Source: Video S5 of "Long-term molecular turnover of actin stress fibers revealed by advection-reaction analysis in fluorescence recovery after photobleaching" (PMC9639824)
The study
The authors build a model for long photobleaching-recovery experiments that separates chemical exchange of actin from bulk movement (advection) of the structures that hold it. They apply it to stress fibers, contractile bundles of actin and nonmuscle myosin II, in cultured A7r5 rat aortic smooth muscle cells, with or without drugs against myosin II (blebbistatin) or actin polymerization (latrunculin A).

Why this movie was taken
The photobleaching experiments used a low latrunculin A dose (10 nM). To help interpret them, a cell was filmed with a much higher dose, 10 μM. The cell expresses mClover2-tagged β-actin (shown in grey), which reports where actin is, including in stress fibers. Single panel, confocal microscope. The printed clock runs from 0 to 420 s over 29 frames, about 15 s apart. Scale bar 20 μm. The exact moment of drug addition relative to 0 s is not stated.

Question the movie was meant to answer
What happens, if anything, to the actin structures of a cell exposed to a high dose of latrunculin A, where in the cell, and when?

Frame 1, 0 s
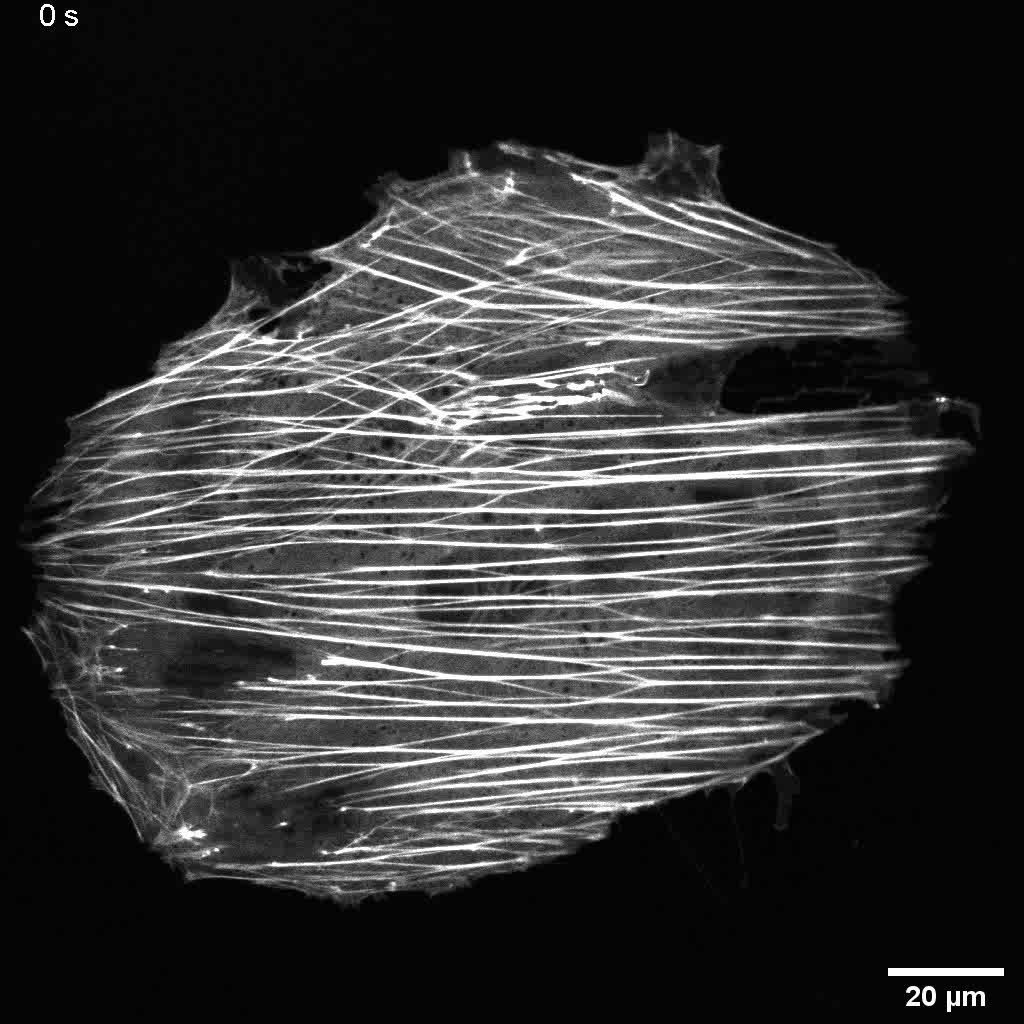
This flattened smooth muscle cell holds itself under tension with stress fibers, bundles of crosslinked actin filaments that nonmuscle myosin II pulls on and that are usually anchored to the substrate through focal adhesions. The tagged β-actin shows dozens of long, straight, mostly parallel fibers spanning the cell, with an obliquely crossing set in the upper part; such straightness fits bundles under load. The diffuse signal between them probably combines unpolymerized actin with a fine cortical meshwork.

Actin in these bundles normally turns over, with subunits lost and replaced from the monomer pool. Latrunculin A binds monomers and blocks their addition, and at high dose can also speed filament disassembly, so 10 μM tests how long the bundles and their anchorage last without resupply.

Most of the network is intact, but not all of it. Above the cell centre, one group of bundles is thick, wavy and broken into short pieces, as if it had lost tension and shortened. Near it, an almost actin-free gap opens between fibers toward the right edge, and several fibers at lower left end bluntly inside the cell. These may be early drug damage, but with the addition time unknown they could also predate it.

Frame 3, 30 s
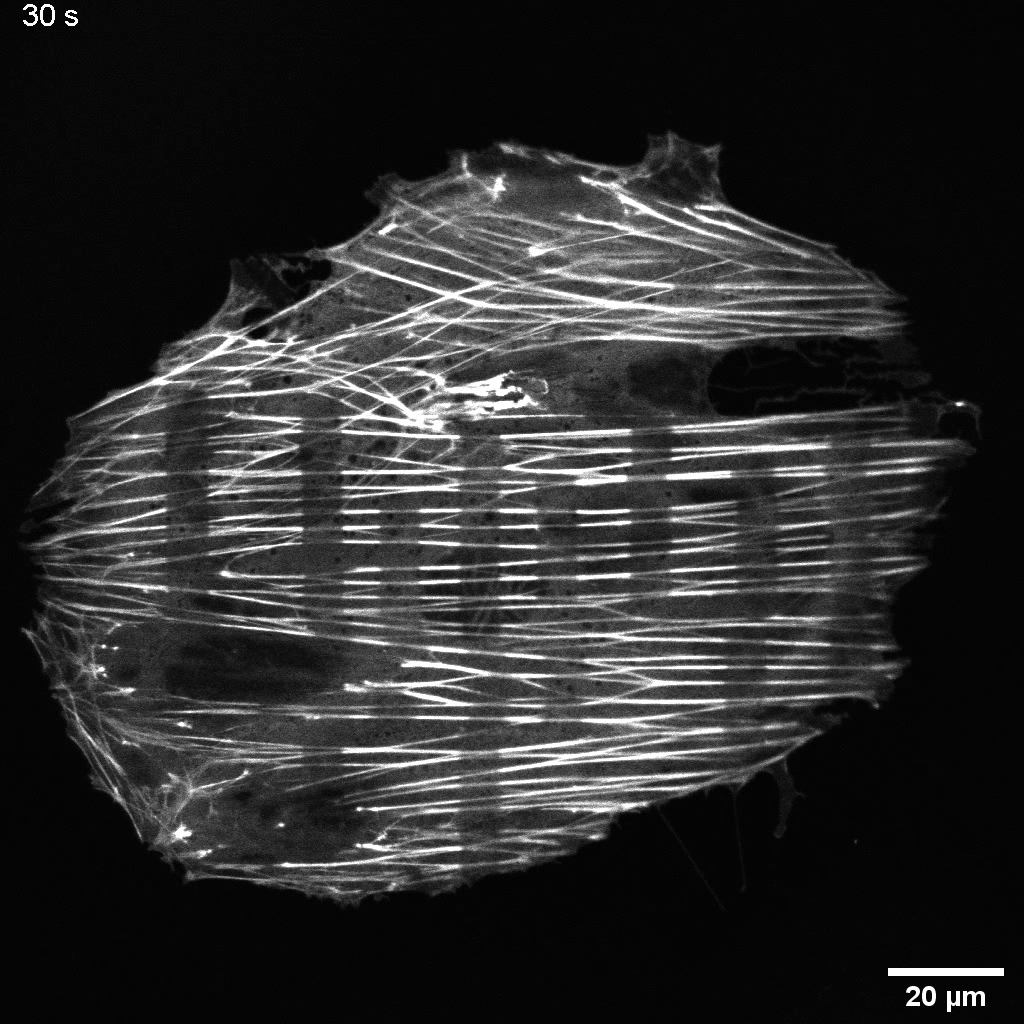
The cell is losing fiber connections in a few places, and the freed bundles are shortening inward while its outline holds. The wavy group above centre has pulled in its free end by about 17 µm in 30 s, at a near-steady pace, and compacted into a denser clump. The blunt-ended fibers at lower left have withdrawn toward the cell centre, leaving an enlarged actin-poor zone: one end by about 14 µm, slowing in the second half, its neighbour by about 18 µm without slowing. Both groups are therefore actively retracting, which makes "early damage" more likely. The steady retractions probably reflect myosin II contraction after an end or neighbouring segment gave way, since severed fibers elsewhere retract fastest at first and then level off (PMC4559901).

The new straight-edged dark bands crossing the central and lower fibers are most likely photobleached stripes rather than breaks: they dim fibers and the signal between them alike, and fibers continue faintly through them, aligned and straight. The upper oblique network is not striped. Since free monomer should mix quickly, stripes that last in the signal between fibers suggest that part of it is slow-moving meshwork. Most bundles thus still appear connected and loaded, with little sign of stripe displacement so far.

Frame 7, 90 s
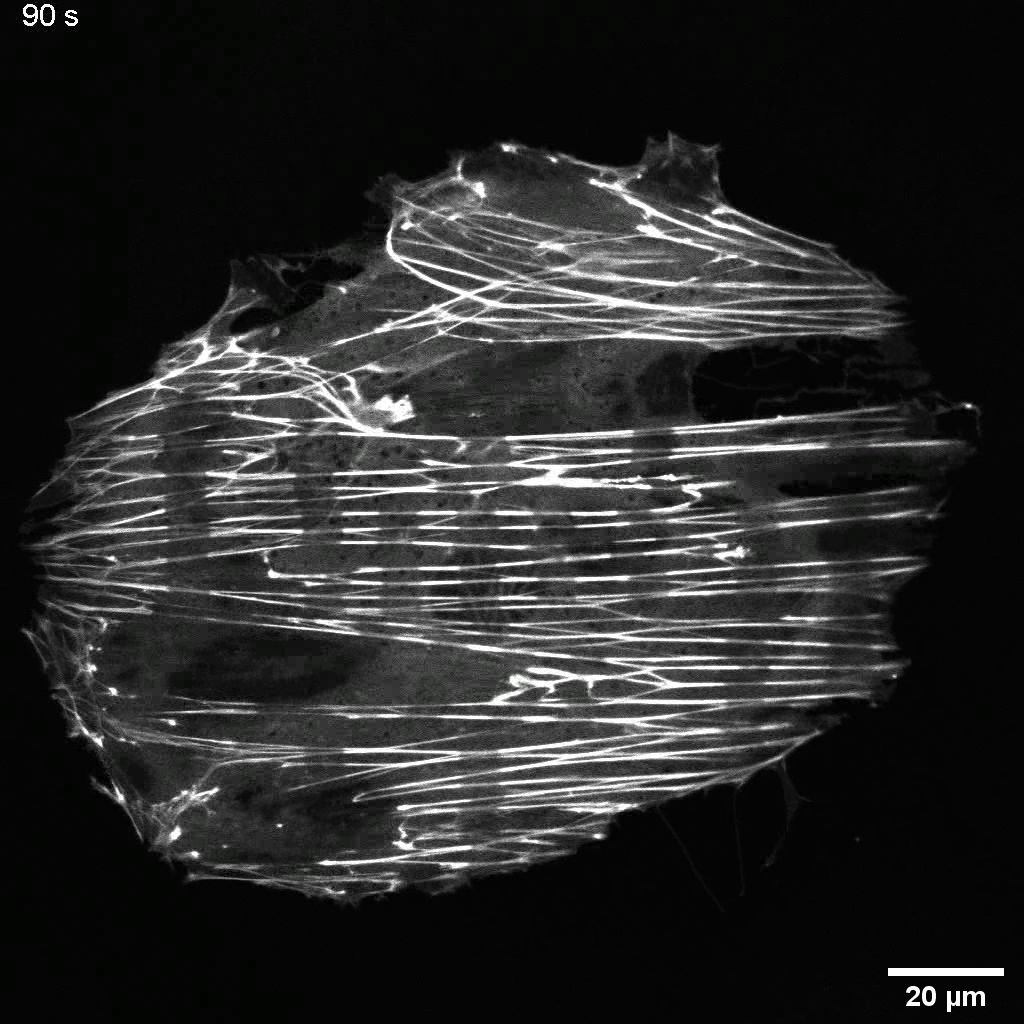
The cell is now losing individual bundles at both ends, and each freed bundle shortens while its neighbours stay straight. Between 45 and 60 s two groups let go near the right margin. One recoils about 11 µm in the first frame interval, then 7, then 3, and clumps; the other keeps withdrawing at 10 to 11 µm per interval and curls. Both end well inside the cell, with actin-poor gaps behind them. By 75 s the oblique set at upper left has also released, and its ends sweep inward into a rounded loop as the adjacent margin gives way slightly.

The earlier retractions continue but decelerate: the clump above centre moves another 23 µm or so, and the lower-left group kinks around its branch points. Slowing fits myosin II contraction meeting compaction and crosslinks to intact fibers. Elastic recoil may add to the fast start in the group that slows, but hardly explains the even pace of the other.

Failure near fiber ends suggests weakened anchorage or terminal segments rather than uniform dissolution. Intact fibers keep their bleached segments almost in place and still dim, so they remain held at both ends, with limited actin exchange so far.

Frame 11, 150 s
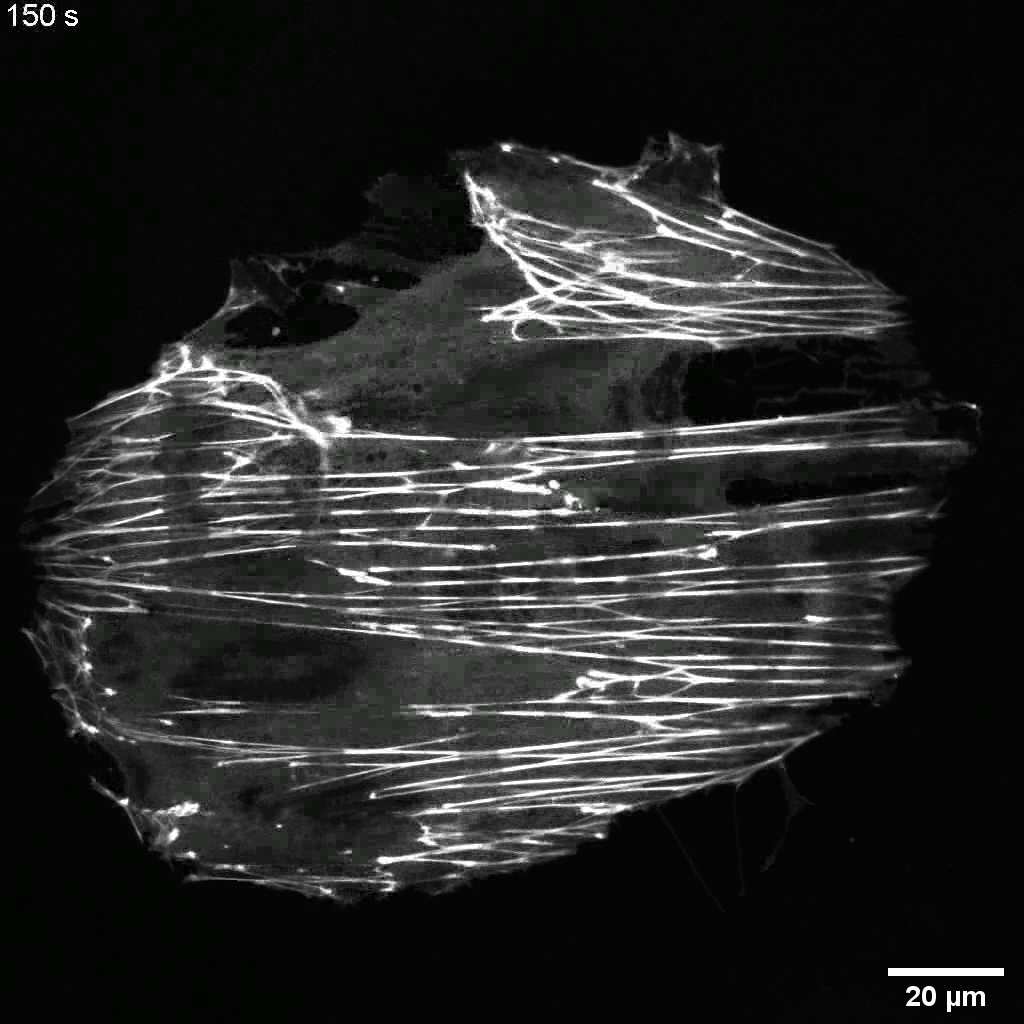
The cell's upper fiber network has now uncoupled from the rest and is collapsing toward its remaining right-hand anchors. The last oblique bundles linking it to the left side let go between about 105 and 120 s. Their ends then shorten steadily by about 14 µm in 30 s, a pace that fits myosin II contraction better than elastic recoil. The adjacent upper-left margin withdraws by roughly 15 to 18 µm, mostly before 120 s, leaving faint remnants on the substrate. The margin was therefore probably held out by those bundles' attachments.

Failure is not confined to fiber ends: at lower left, a nearly continuous bundle now has a wide gap between a short stub and a retracted end, which weakens the idea of failure mainly at terminal anchorage. One freed bundle near the centre gathers into beads as it shortens, probably through uneven contraction.

Even an unbroken bundle, the one bordering the upper gap, is deforming unevenly: a bleached mark on it lengthens from about 8 to 12 µm, while the next bleached mark and the stretch between them shorten. One weak segment seems to be yielding as its neighbours contract, resembling the local strain sites known in stress fibers (PMC3749209). Fibers nearer the lower margin still keep their bleached segments in place.

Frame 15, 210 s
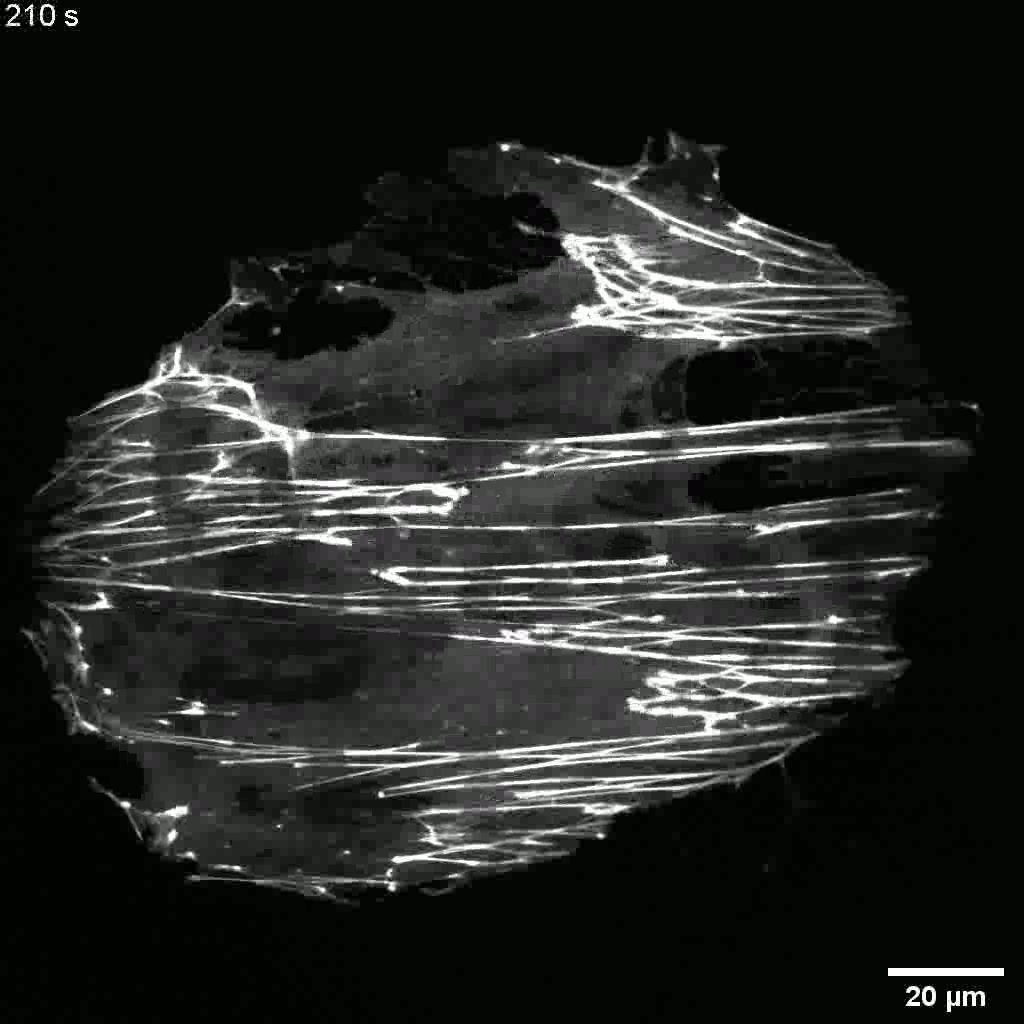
The cell keeps losing bundles through its middle and lower regions, while those already freed go on shortening. The detached upper network draws in about 16 to 18 µm, at 4 to 5 µm per frame on average and slowing slightly, and densifies, which fits continued myosin II contraction. The actin-poor hole behind it widens as thin cytoplasm withdraws.

Below centre, a freed bundle end retracts nearly 40 µm, fast until about 180 s and then slowing as it folds into clumps, probably against crosslinks to intact neighbours. The central beads stay with two bundle ends and gather into one clump, so their actin is being packed rather than lost.

One oblique bundle fails only partly around 180 s: thick material gathers at both sides of the break, but a faint strand still spans it. The unbroken bundle bordering the upper gap also keeps yielding in one place. Its bleached mark there stretches from about 12 to 19 µm, while the next bleached mark shrinks to about 3 µm and the stretch between them shortens. Bleaching accounts for that segment's dimness but not for its lengthening. Bundles may thus give way in steps, filaments sliding apart at a weak point while the rest contracts. Many straight fibers still span much of the cell. Most of the outer margin holds, though the lower-left edge bows in a few micrometres between two anchors.

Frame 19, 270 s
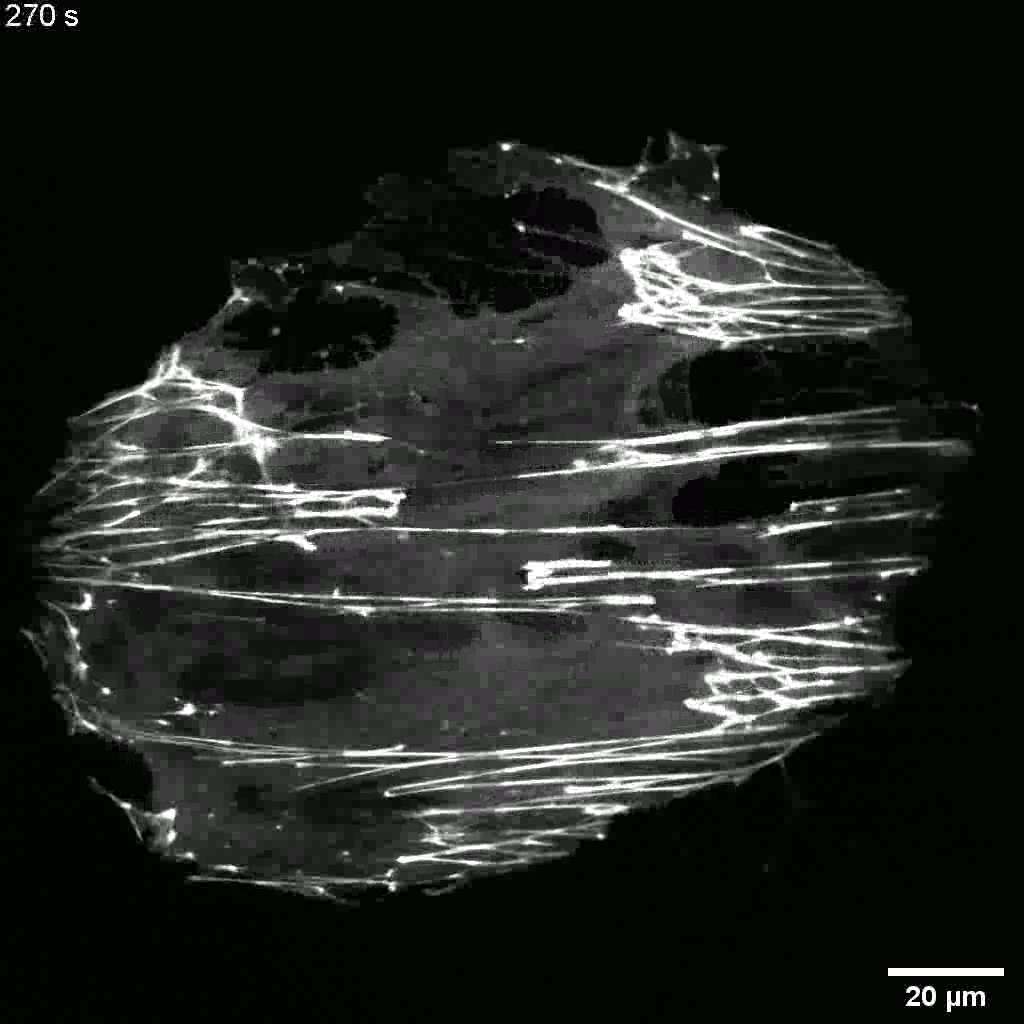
The cell goes on severing its central bundles, and one freed segment gives the clearest sign so far of active contraction. This hairpin-shaped bundle has an arm whose far end is the one that let go near the right margin at 45 to 60 s, so it has no anchor there. The turn moves about 25 µm toward the right-hand anchors at a near-even 6 µm per frame, while the arm's free end moves the opposite way. The arm shrinks from roughly 50 to 15 µm and thickens, so its actin is being packed together, probably by myosin II, rather than merely recoiling or dissolving.

Above it, the bundle that had been yielding parts between 240 and 255 s within its stretched, bleached segment, and the gap reaches about 18 µm by 270 s. The neighbouring partly failed bundle still keeps a strand, fainter than before. This supports stepwise, local failure along a bundle's length; since that weak point lies in a bleached patch, light damage there cannot be excluded.

The upper network slows to about 9 µm over the minute, probably resisted by compaction, and a thin strand trailing from it parts between 240 and 255 s, leaving a fixed dot. Fibers near the lower margin mostly stay straight, although one short bundle there pulls in its end by about 9 µm, so damage remains uneven.

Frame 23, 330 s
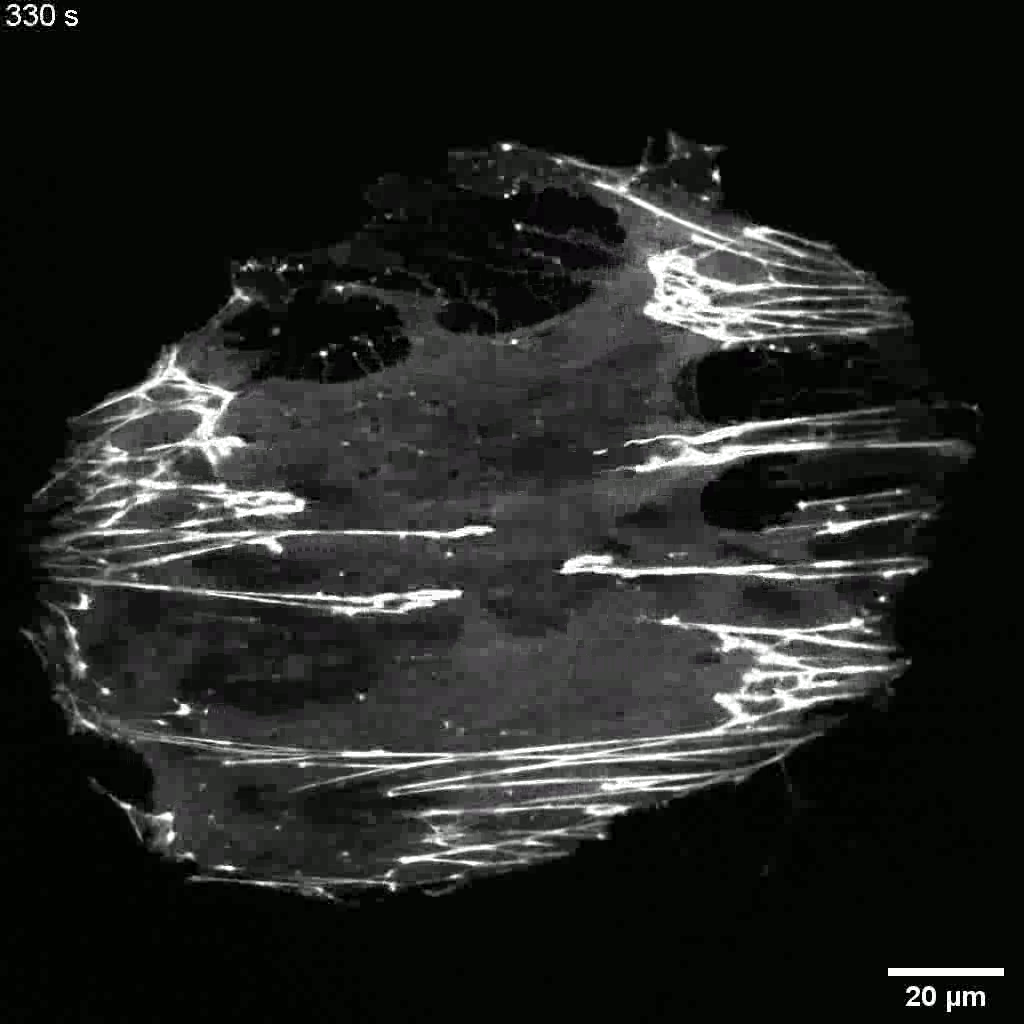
The cell has now lost essentially all the continuous bundles across its middle. The long straight central fiber parts toward its right side between 285 and 300 s, after its last stretch there had thinned, and the partly failed oblique bundle loses its faint strand at about the same time. That bundle's left end retracts 4 to 5 µm per frame, up from about 2.5 µm before 270 s. The fading strand may therefore have resisted it slightly, but a side branch to the central fiber lets go in the same period and could equally have released it.

Shortening is concentrated toward the free ends. In the bundle just below centre, the tip withdraws about 33 µm while branch points farther along move only a few micrometres, so the segment between them shrinks from roughly 50 to 20 µm and thickens. Crosslinks or substrate attachments probably hold the inner part while myosin II packs the outer part. A small fragment separated from a bundle at right still follows it, suggesting a faint remaining tether.

The hairpin slows and compacts, and the upper network creeps only about 5 µm. Most lower-margin fibers and the outline persist, and bleached marks on those fibers stay in place and only partly refilled, so they are still held and exchange little actin.

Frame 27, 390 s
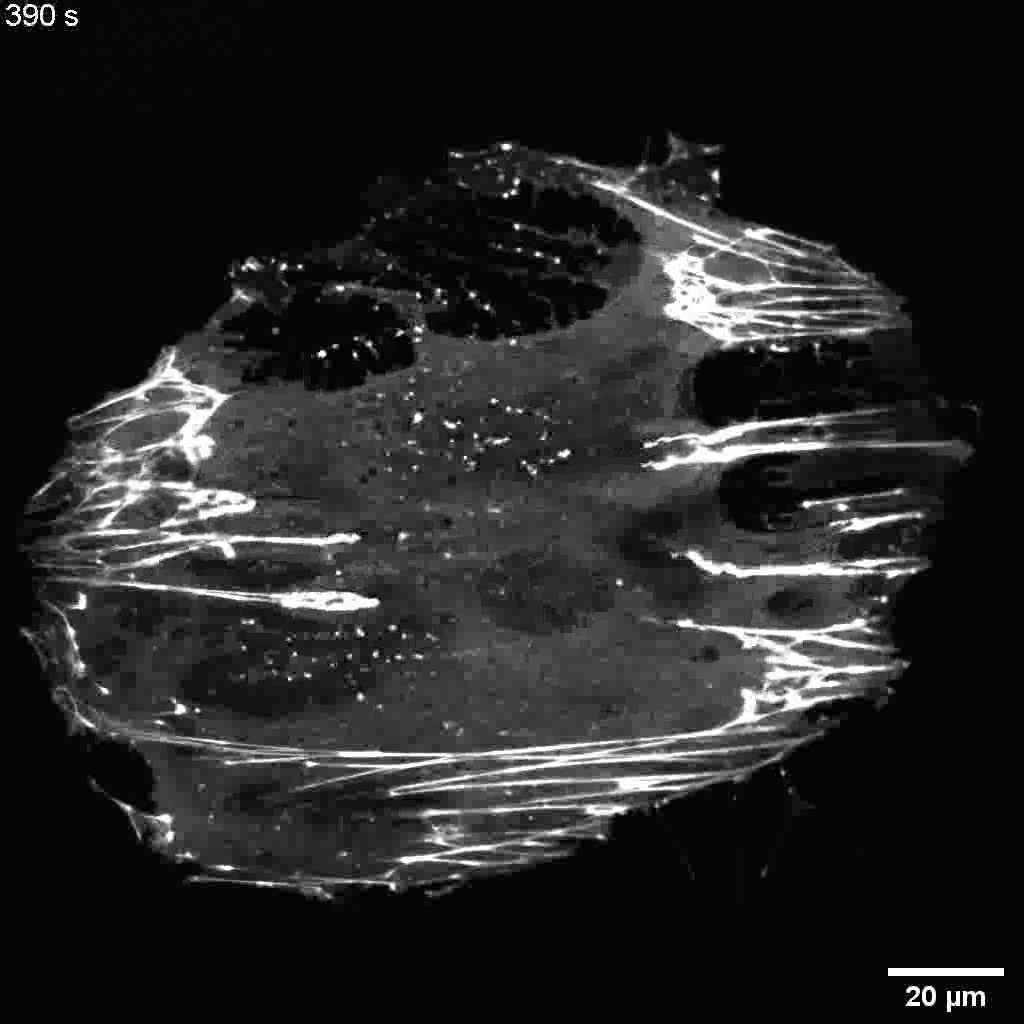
The cell's freed bundles are shortening more and more slowly, while small actin foci appear where bundles used to run. The two central ends on the left retract about 23 and 15 µm and the facing right-hand end about 22 µm, the last with a burst of nearly 9 µm between 345 and 360 s as its hairpin tip curls over. All slow to roughly 2 to 3 µm in the last frame, with thickened tips, as expected if packed actin and myosin II resist further contraction. The trailing fragment rejoins its bundle by about 360 s, supporting a faint tether.

From 345 s, faint dots line up in that bundle's wake. By 390 s the foci have become brighter and about three times as numerous above centre, and have doubled, partly in rows, at lower left. They probably form as residual filaments or cortical meshwork contract or aggregate, though adhesion remnants are possible; in other cells, latrunculin B leaves punctate active myosin once bundles are gone (PMC12386929). Part of the step at 360 s is a video-compression refresh, which restores faint detail, but the foci keep brightening afterwards.

The upper network creeps only about 3 µm. Most lower-margin fibers remain straight, so even now the drug has not dissolved every bundle.

